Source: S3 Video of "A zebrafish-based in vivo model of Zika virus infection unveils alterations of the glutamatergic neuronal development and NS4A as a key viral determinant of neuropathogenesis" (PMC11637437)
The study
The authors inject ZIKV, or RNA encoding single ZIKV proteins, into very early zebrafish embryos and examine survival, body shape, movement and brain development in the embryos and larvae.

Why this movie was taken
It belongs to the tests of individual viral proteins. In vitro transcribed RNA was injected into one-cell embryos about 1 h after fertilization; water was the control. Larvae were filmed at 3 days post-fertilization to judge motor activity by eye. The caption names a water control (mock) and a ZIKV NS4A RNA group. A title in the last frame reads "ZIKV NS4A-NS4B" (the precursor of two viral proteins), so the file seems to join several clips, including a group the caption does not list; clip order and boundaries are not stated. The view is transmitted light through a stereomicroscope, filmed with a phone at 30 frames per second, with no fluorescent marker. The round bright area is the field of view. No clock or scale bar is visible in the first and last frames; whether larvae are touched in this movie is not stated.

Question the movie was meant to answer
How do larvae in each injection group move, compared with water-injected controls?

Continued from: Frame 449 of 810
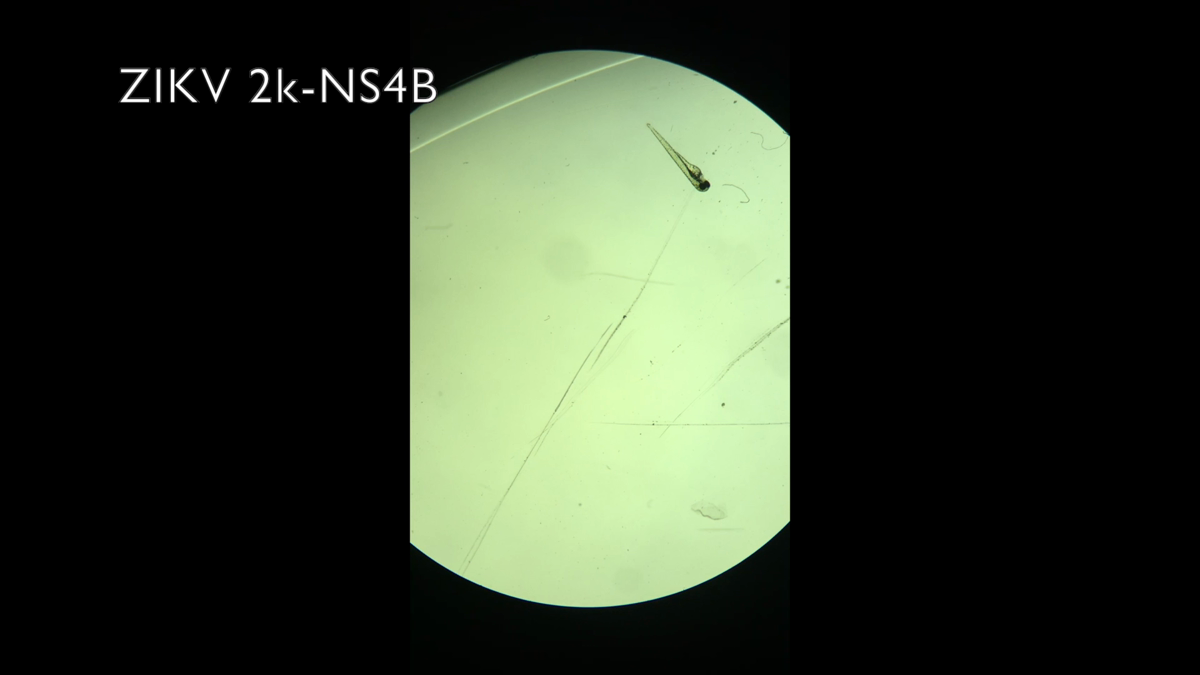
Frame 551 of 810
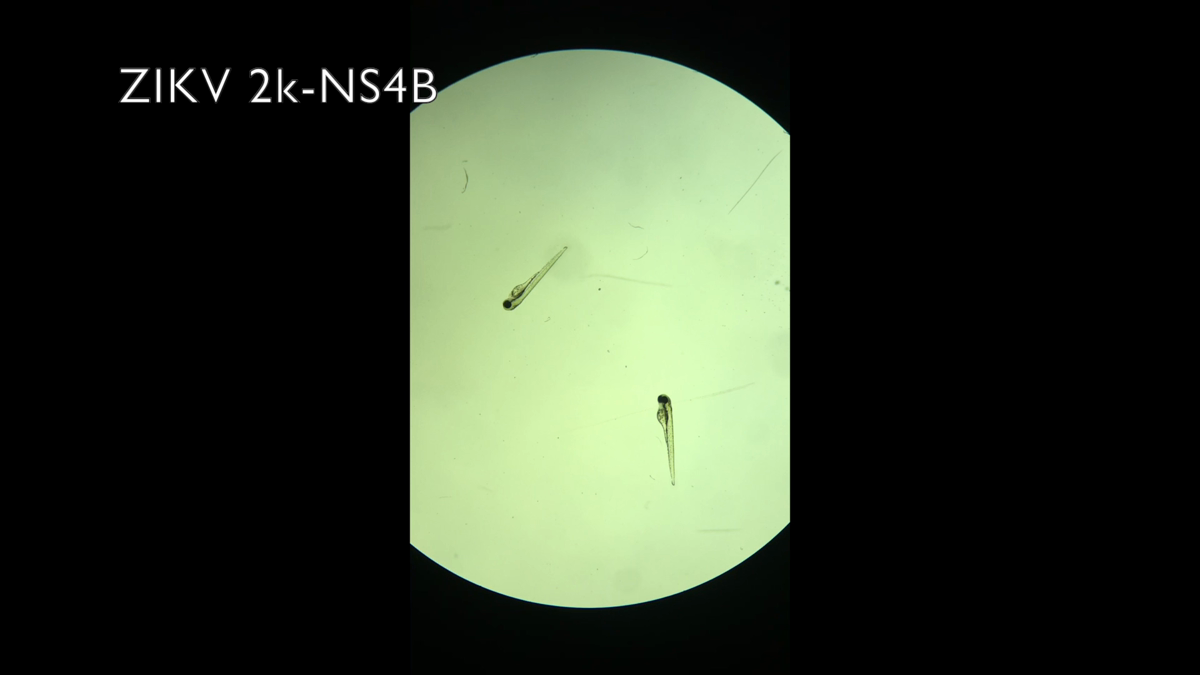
The 2K-NS4B larvae remain inactive while their dish is moved beneath the microscope for about 3.4 s. The first larva is carried out of view and different siblings enter, bringing the number seen to at least four. None shows a tail bend or swimming bout. The second larva moves with its neighbouring fibre, and the last two keep almost the same spacing and headings for more than a second, so their travel is passive. The second also rolls from showing both eyes toward its flank, perhaps through water flow or a slight balance adjustment.

All four have straight trunks, pigmented eyes and tapering yolks, so near-normal body formation is not confined to one animal, and their stillness is harder to blame on a deformed trunk than in the curled NS4A larvae. Weak sensory drive or hindbrain and spinal output is possible, as is a muscle defect that leaves shape intact. Yet each larva is followed for under 2 s, shorter than the controls' rests, and the dish motion may be a weak stimulus, so a motor deficit is suggested but not shown.

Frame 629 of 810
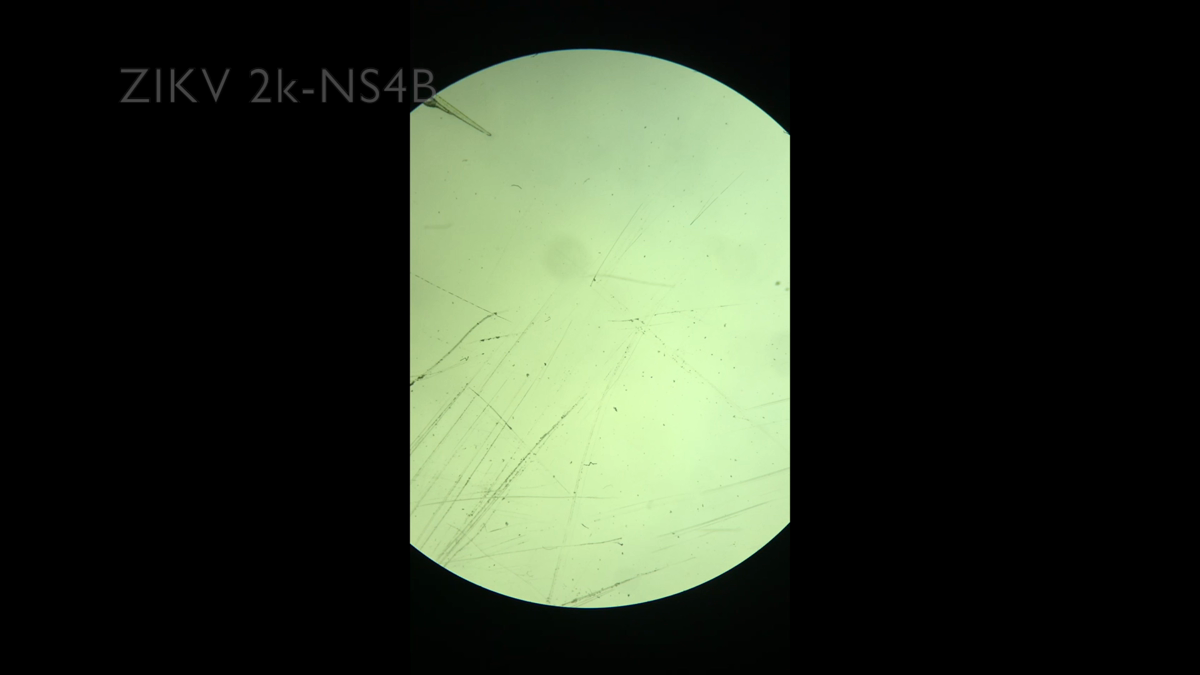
The 2K-NS4B larvae remain inactive for another 2.6 s, and their clip ends without a tail bend or swimming bout. As the dish moves, the pair leaves view and two straight-bodied larvae enter with pigmented eyes and tapering yolks. They are probably new animals, because the dish's travel places the earlier ones several body lengths away, so about six siblings have now been seen. Both shift in step with the dish scratches, so their travel is passive.

Once the dish slows, one larva slides about half a body length past the scratches and pivots gradually with its trunk unbent. It moves largely sideways rather than head-first, so residual water flow is likelier than tail-driven thrust.

The dish sweeps by up to about 0.4 body length every 0.07 s, nearly as fast as the sweep just before the controls' first bout. Hair cells should sense some of this flow, yet no visible motor response follows. This strengthens the impression of reduced activity in larvae whose bodies look able to swim. But most controls in view during their sweep did not bend either, and the roughly 7 s clip usually shows only one or two animals, each briefly, so rare bouts could have been missed.

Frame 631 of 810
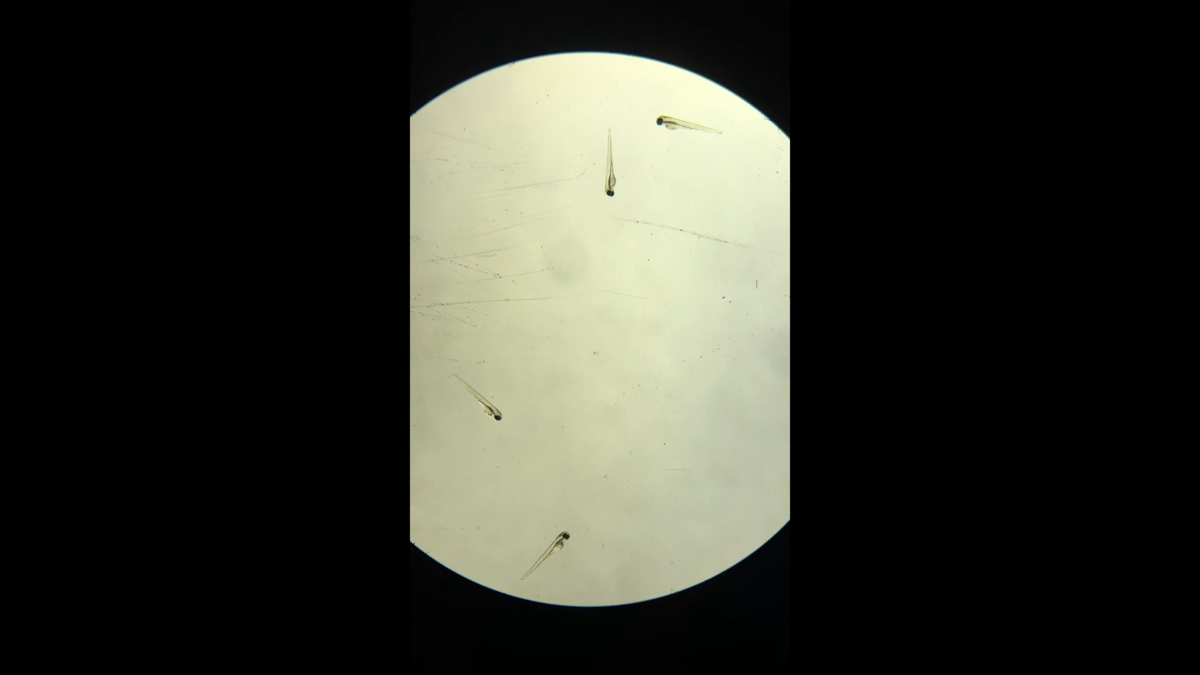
The film has cut to another dish, so the four larvae now in view are a new group and not 2K-NS4B animals that swam in. No title names them yet, but the file's last frame reads NS4A-NS4B, so they are probably that precursor group.

All four have unbent trunks, pigmented eyes and a yolk tapering toward the tail. Axis extension and eye formation therefore look near normal, unlike in the curled NS4A larvae, although the yolk region looks rather full in two and mild swelling cannot be judged at this size.

If they do carry the precursor, its processing matters. In other flaviviruses, the viral NS2B-NS3 protease cuts NS4A from 2K before host signal peptidase efficiently frees NS4B. Without that protease, the two proteins may stay fused in the endoplasmic reticulum membrane, perhaps altering NS4A's toxicity. Four well-spaced larvae should make independent swimming easier to recognise, but two frames across a cut show no activity either way.

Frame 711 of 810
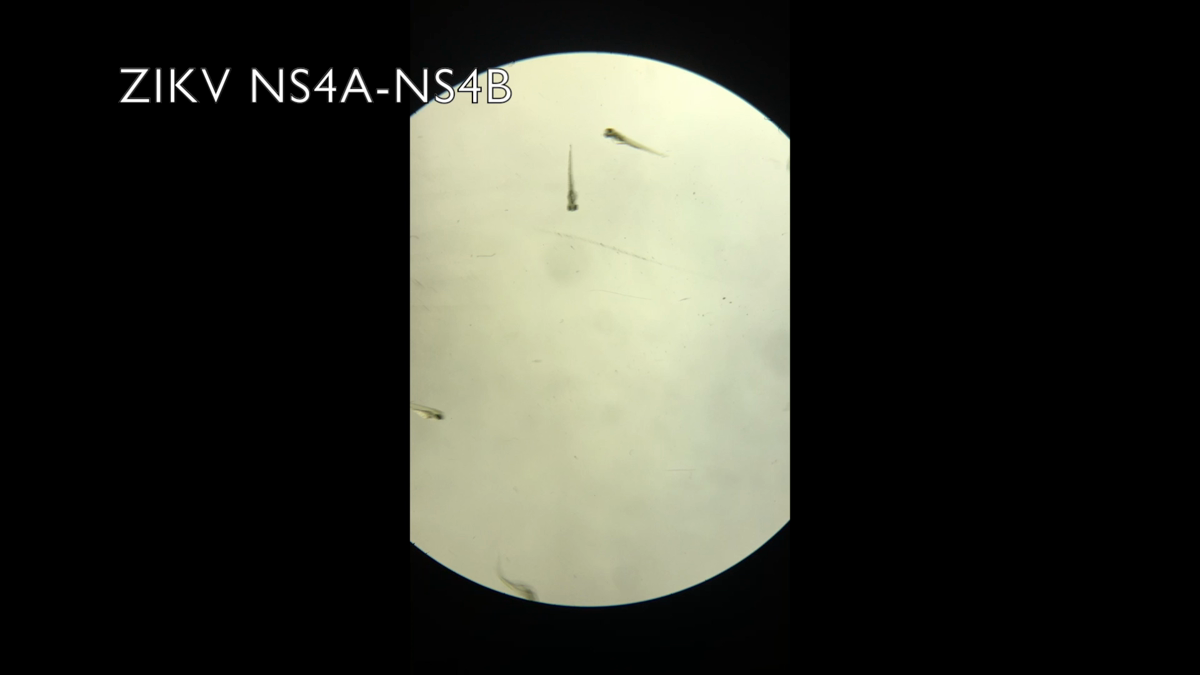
An NS4A-NS4B larva shows that its motor pathway can still produce a strong bend, the first clear one in any RNA-injected group. The title confirms the earlier guess about this group. For about 2.6 s all four larvae rest with straight trunks, shifting only slightly with the dish. Then, within less than 0.07 s, the larva nearest the field's lower rim curves its trunk and tail and swings roughly a right angle away from its old heading, its head end reaching the rim. Its neighbours stay unbent, so dish motion alone cannot explain this.

The dish is jolted in the same instant, and the other three larvae are displaced without bending. Two roll to show both eyes and another pivots, which may be passive or postural correction. The coincidence suggests a startle: the jolt probably excited inner-ear or lateral-line hair cells, driving hindbrain escape neurons and one-sided muscle contraction. In other zebrafish larvae tapped dishes evoke bends after about 7 ms (PMC8272403), well inside this gap. NS4A larvae showed no comparable bend after their jolts, but jolt strengths may differ, and one responder cannot represent its group.

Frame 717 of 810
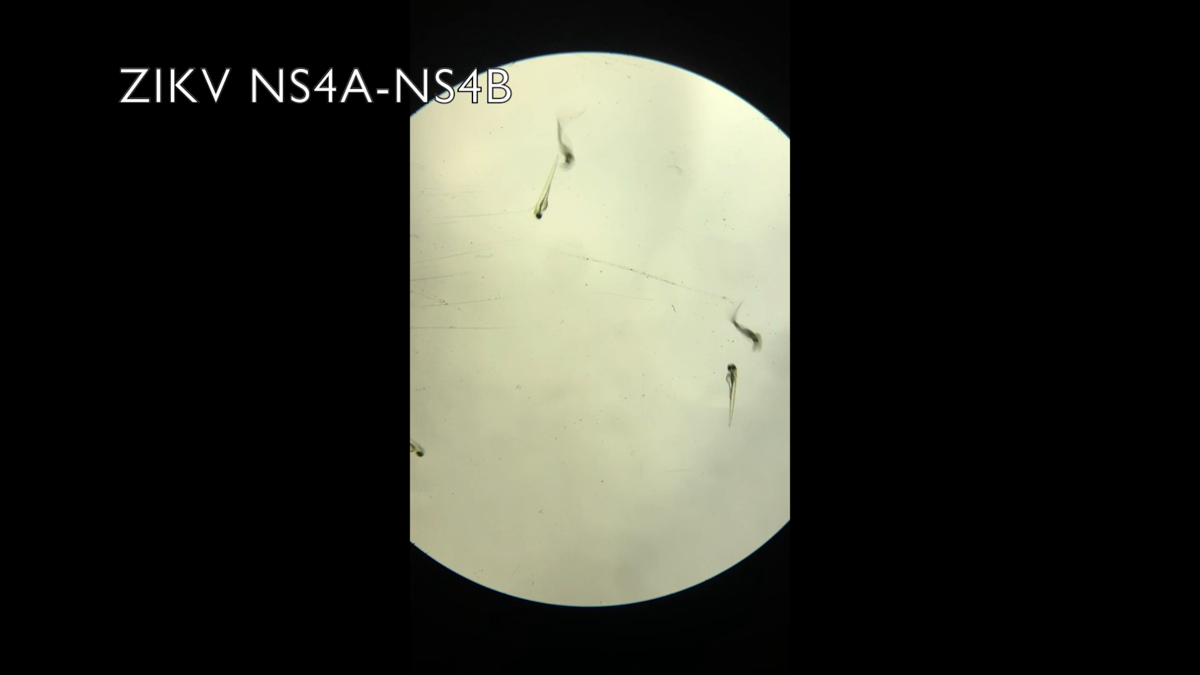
At least two more NS4A-NS4B larvae now bend hard, so the earlier response was not confined to one animal. One enters with its trunk curved, then reshapes into a blurred S as its head advances more than a body length in under 0.2 s. The other stays straight for most of the interval, then within 0.1 s bends and swings its head through more than a right angle. The scratches barely shift during that turn, so muscle contraction is the likely cause. The S shapes suggest that spinal circuits still alternate left and right.

Moving shadows, probably surface ripples, support a water disturbance exciting ear and lateral-line hair cells. The late turn could be a response to a later ripple or a slower escape pathway; contact with its neighbour is also possible. That neighbour merely shifts back and forth unbent, and the straight newcomer probably drifts too, so responses vary.

This argues against general paralysis, but matched stimulation of controls is still lacking.

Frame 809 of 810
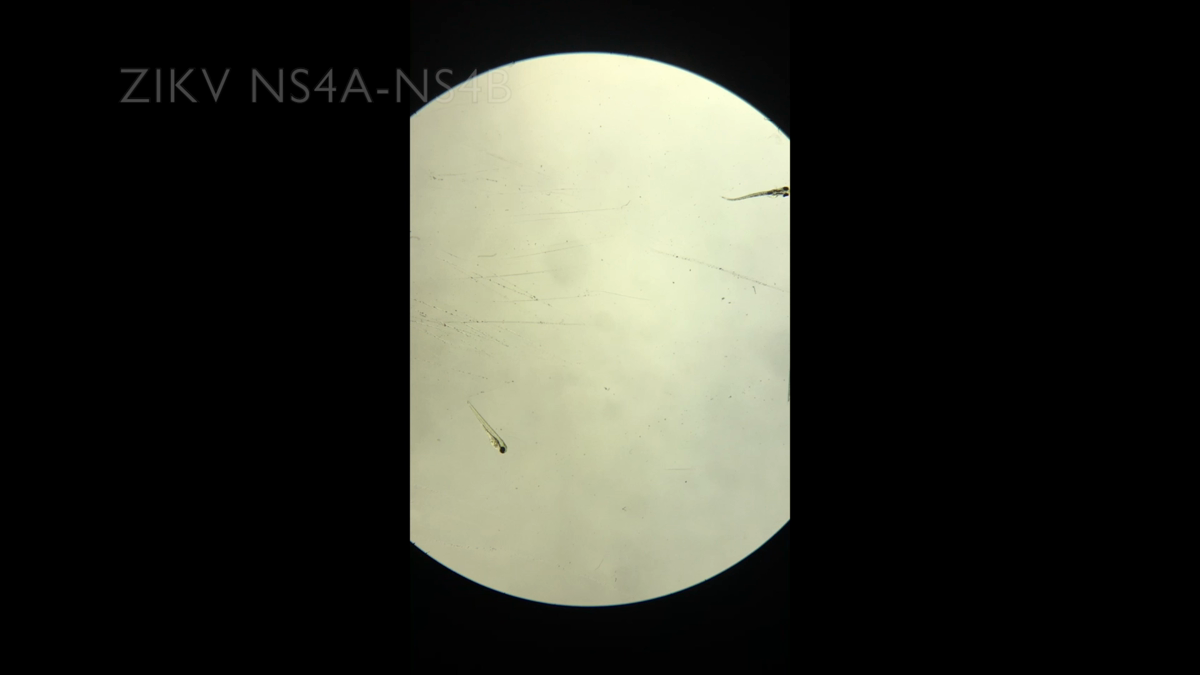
The NS4A-NS4B larvae keep swimming in brief bouts separated by rest, like the controls. Within about 0.15 s both bent larvae leave view, one in a full S-shape, while the scratches barely shift, so tail thrust, not dish motion, carries them off. The three remaining larvae then stay unbent for about 2.2 s, rolling between flank and upright. A weaker dish shake and ripples midway evoke no bend in any of them, so even larvae in this group do not answer every disturbance.

The upper larva then goes from straight to a deep C-shaped bend within 0.07 s, turns about a right angle and is nearly two body lengths away after 0.13 s. It swims on head-first for more than another body length, its tail still curving. The neighbour called unbent earlier is therefore also capable of swimming. The dish moves very little as the bend starts and the next visible ripples follow it, so the bout may be spontaneous, although an unseen stimulus is possible.

Sensory drive or spontaneous command, hindbrain and spinal circuits, and muscle evidently work well enough for propulsion. Activity looks preserved compared with the inactive NS4A and 2K-NS4B larvae, perhaps because the uncut precursor is less harmful, but unmatched jolts, short clips and unknown protein doses prevent ranking the groups.

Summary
Zebrafish larvae swim when sensory input and hindbrain circuits drive spinal motor neurons, which contract trunk muscle on alternating sides. At 3 days spontaneous swimming is infrequent (PMC7029186), so short clips can miss it. Among water controls (0–7 s), no larva in view bent for 3.7 s. As a fast dish sweep ended, one then turned about 70 degrees with alternating tail bends, and another swam nearly a body length by about 4.9 s. NS4A larvae (7–14 s) made no evident bend, even after repeated dish jerks at about 11.9–12.5 s; three of the five seen were stunted, curled and swollen, probably with oedema. 2K-NS4B larvae (14–21 s), probably six animals, had straight trunks and tapering yolks, but also showed no bout while the dish swept them about. NS4A-NS4B larvae (21–27 s) rested for about 2.6 s; with a dish jolt at 23.7 s one bent at once, and two more bent or swam within about 0.2 s. A later, weaker shake evoked nothing, but one larva made a C-bend and swam from about 26.3 s, so circuits and muscle could still produce thrust. Most other displacement was passive.

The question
The movie answers partly. Controls swim in brief bouts (frames 113–147). NS4A larvae appear less active: none visibly bends in frames 211–419, including the straight larva followed through the jerks (357–377). 2K-NS4B larvae also appear inactive (421–629), despite a dish sweep nearly as fast as the controls', but each is watched only briefly. NS4A-NS4B larvae clearly bend and swim (711–721 and 789–809), so they resemble controls more than the other two RNA groups do. These are impressions from a few animals. No larva is touched in view, dish motion was unmatched, clips last only 6–7 s and brief twitches could be missed. The movie cannot rank the groups or separate neural defects from muscle weakness, malformation or ill health.

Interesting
1. NS4A siblings range from straight to severely curled and swollen, yet all have pigmented eyes. Uneven RNA dose could explain this, or trunk and tail growth may be more sensitive than eye formation. The contrast is clear; its cause is uncertain. Co-inject a fluorescent tracer, titrate the RNA, include a nontranslatable NS4A RNA, and film heartbeat and circulation.

2. 2K-NS4B larvae stay still despite near-normal bodies, suggesting that movement can fail without malformation. Confidence is low, because rare bouts could be missed. Track many larvae for minutes with calibrated touch and vibration, then record from motor nerves and stimulate muscle directly to locate any fault.

3. NS4A-NS4B larvae swim although the precursor contains NS4A. In dengue and related viruses, host signal peptidase frees NS4B only after the viral protease has cut NS4A from 2K (PMC11271582), so the uncut form may persist here and be less harmful, or simply less abundant. The swimming is clear, but the explanation is a guess. Measure protein amount and cleavage by immunoblot, then co-express active or inactive NS2B-NS3 protease at matched doses.

